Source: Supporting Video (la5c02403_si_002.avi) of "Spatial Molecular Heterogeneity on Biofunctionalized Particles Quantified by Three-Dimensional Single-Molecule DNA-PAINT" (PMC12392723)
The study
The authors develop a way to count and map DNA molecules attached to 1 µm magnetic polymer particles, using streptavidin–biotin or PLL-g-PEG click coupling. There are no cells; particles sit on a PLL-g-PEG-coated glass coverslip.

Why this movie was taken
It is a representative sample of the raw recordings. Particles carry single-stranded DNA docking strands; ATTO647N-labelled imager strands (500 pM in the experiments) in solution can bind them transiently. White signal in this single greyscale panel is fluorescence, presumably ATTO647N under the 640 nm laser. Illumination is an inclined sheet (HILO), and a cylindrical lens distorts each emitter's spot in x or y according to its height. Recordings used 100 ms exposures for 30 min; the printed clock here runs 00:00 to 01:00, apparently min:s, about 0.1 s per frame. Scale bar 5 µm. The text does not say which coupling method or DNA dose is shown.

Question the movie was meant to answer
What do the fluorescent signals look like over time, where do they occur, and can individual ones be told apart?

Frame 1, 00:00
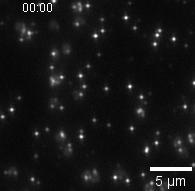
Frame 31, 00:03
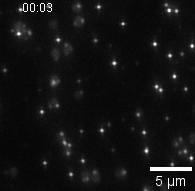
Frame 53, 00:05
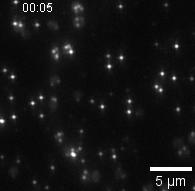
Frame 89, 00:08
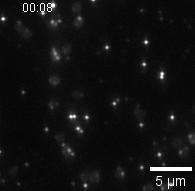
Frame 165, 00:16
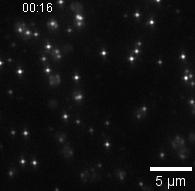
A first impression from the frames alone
Imagers bind widely off the particles, with nearly uniform spot shape. Frames: about 20-40 compact spots are lit between the discs at any time, mostly at fresh places, and their shape varies less than that of spots on the discs. Established: a cylindrical lens changes spot shape with height. Inference: these emitters share one height, probably the PLL-g-PEG-coated glass, so they are docking DNA on the glass or transient sticking of imagers or dye. Visits begin only several times more often per area on the discs, so the contrast is modest for a particle-counting assay, and this background could add to particle counts.

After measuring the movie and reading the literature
Imager strands also bind the glass between particles
Between the DNA-coated particles, fluorescent strands keep landing for about one second within one narrow band of heights, almost certainly on the coated glass, a background that the authors already report and remove.

What cannot be tested comes first. The paper has one movie. There is no docking-free, bare-glass or mismatched-imager recording and no brightfield, so the cause of the off-particle signal and the absolute height of its plane remain inferences.

The movie shows imager strands blinking on 1 µm DNA-coated particles that lie on polymer-coated glass. The first reader noted that the space between them lights up too. It does: a median of 28 compact spots is lit there per frame, and 2,179 of 4,050 tracks begin there, 5.7 per µm2 per minute, nearly independent of distance from particles.

The shape claim holds. Off-particle spots vary about half as much in elongation as on-particle spots in the same fit, 0.063 against 0.117, also without saturated spots. With the paper's calibration read by eye, off-particle emitters span about 450 nm including fit error, on-particle emitters more than a micrometre. The pre-stated refutation, a 1 µm spread, is not met. The band is not perfectly flat: its spread exceeds measurement noise. Sitting on the coverslip is a strong inference. Contrast was undersold by onsets, 9.4-fold, yet is only 3-fold for bright spots per frame.

What holds the imagers there is open. Off-particle visits last 0.87-1.00 s at every setting tried, near the 1 per s dissociation rate the authors use. The same 30 nm spot is revisited after at least 5 s dark 43 times against 5.7 by chance, but this involves only 76 of 1,211 events. Both fit docking DNA on the glass; lasting coating defects could do the same. Against it: on-particle visit time depends on threshold (0.50-1.24 s), visit lengths are over-dispersed, glass events are not enriched near particles, controls without DNA are not empty, and published background does not grow with DNA dose. I lean to non-specific sticking and keep docking DNA at about 40%.

The source paper already covers the main point. It ascribes background localizations to non-specific imager-glass interactions that limit quantification and differ between glass preparations, plots and removes them, and counts them in particle-free regions. The same group earlier reported non-specific binding on this polymer and proposed ssDNA attaching to exposed lysines. Only the visit times and revisits of glass events in this clip were not found in what I opened. The counting concern is fair but modest: the glass onset rate is about 11% of the particle rate per area. Overall: real, ordinary, already acknowledged.

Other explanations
1. Docking strands on the glass (desorbed or carried over): ~40% as a sizeable share; evidence under best_explanation. Needs equal-glass comparison of complementary and non-complementary samples, not available.
2. Free imagers caught in solution: immobile multi-frame spots in one narrow band speak against it for bright spots (~2%); it may add to the 68% of dim off-disc tracks seen in a single kept frame.
3. Unseen particles under the off-disc spots: no halos in the median image and no 1 µm height spread; no brightfield to settle it; ~2%.
4. Detection noise, compression or repeated frames: multi-frame spots, flat sub-pixel phase, differing frames; ~1%.
5. Revisits are one blinking emitter or linking errors: excess persists with linking gaps of 0, 1 and 2 frames (51, 43, 43 pairs; null 5-6) and for >=20 s dark (23, 17, 16; null about 2.5); ~10%.
6. Same site, fixed brightness defect: revisit pairs mix bright and dim events (18 bright-bright, 15 mixed, 10 dim-dim), near independence, so brightness does not identify a site type; not decisive.

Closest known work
Nearest: PMC12392723 itself (source, opened): same background on the same glass, named, counted, removed and ascribed to non-specific imager-glass contact; no kinetics of it found.
PMC11533166 (opened in passages; same group, flat PLL-g-PEG surfaces): same polymer and method, koff about 1 per s, non-specific about 2% of specific localizations, strongly cut by overnight PBS; proposes ssDNA attaching non-specifically through exposed lysines, the mechanism that docking DNA on glass would need. Differs: no particles; strands deliberately coupled to the surface.
PMC10311592 (opened in passages; antibody nanoparticles on glass): non-complementary imager shows negligible interaction with glass. Differs: coating, strands, TIR.
PMC12982735 (opened, one section and a keyword search): separates specific from non-specific binding by exponential waiting times, needing >=5 events per site. No off-disc site here exceeds 4, so the test cannot be applied.
PMC7820506 (opened in passages): non-specific imager events in tissue. Differs: tissue.
Left as new: only the visit time and the above-chance revisits of glass events in this one clip.

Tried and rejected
Enrichment near particles (local shedding): not found; bright onsets are slightly fewer near discs, 2.4 per µm2 at 0.9-1.2 µm v 3.5 at 3-7 µm.
Shorter visits on discs (tau 0.57 v 0.92 s): depends on brightness threshold, 0.56 s (n=835) at the lowest to 1.15 s (n=45) at the highest; dimness and crowding are the likely reason, so neither a difference nor a close match on/off is established.
Longer visits at revisited sites: no, mean 1.24 s (184 events) v 1.23 s (1,027).
Dim off-disc spots as a separate height layer: median z -125 v -90 nm, only noisier.
Uniform shape as a saturation effect: survives without saturated spots.
Strict single height: off-disc shape varies more than noise (0.063 v 0.012).
Revisit test on discs as positive control: 83 pairs v 45.7 (max 65), detectable but weakened by crowding.
Revisits from dense patches or pixel locking: 39 v 4.6 after patch removal; phase flat.
Glass background as a large share of particle counts: off-disc onset density is about 11% of on-disc, and 87% of disc tracks lie >250 nm from the reference near the glass band, so modest.

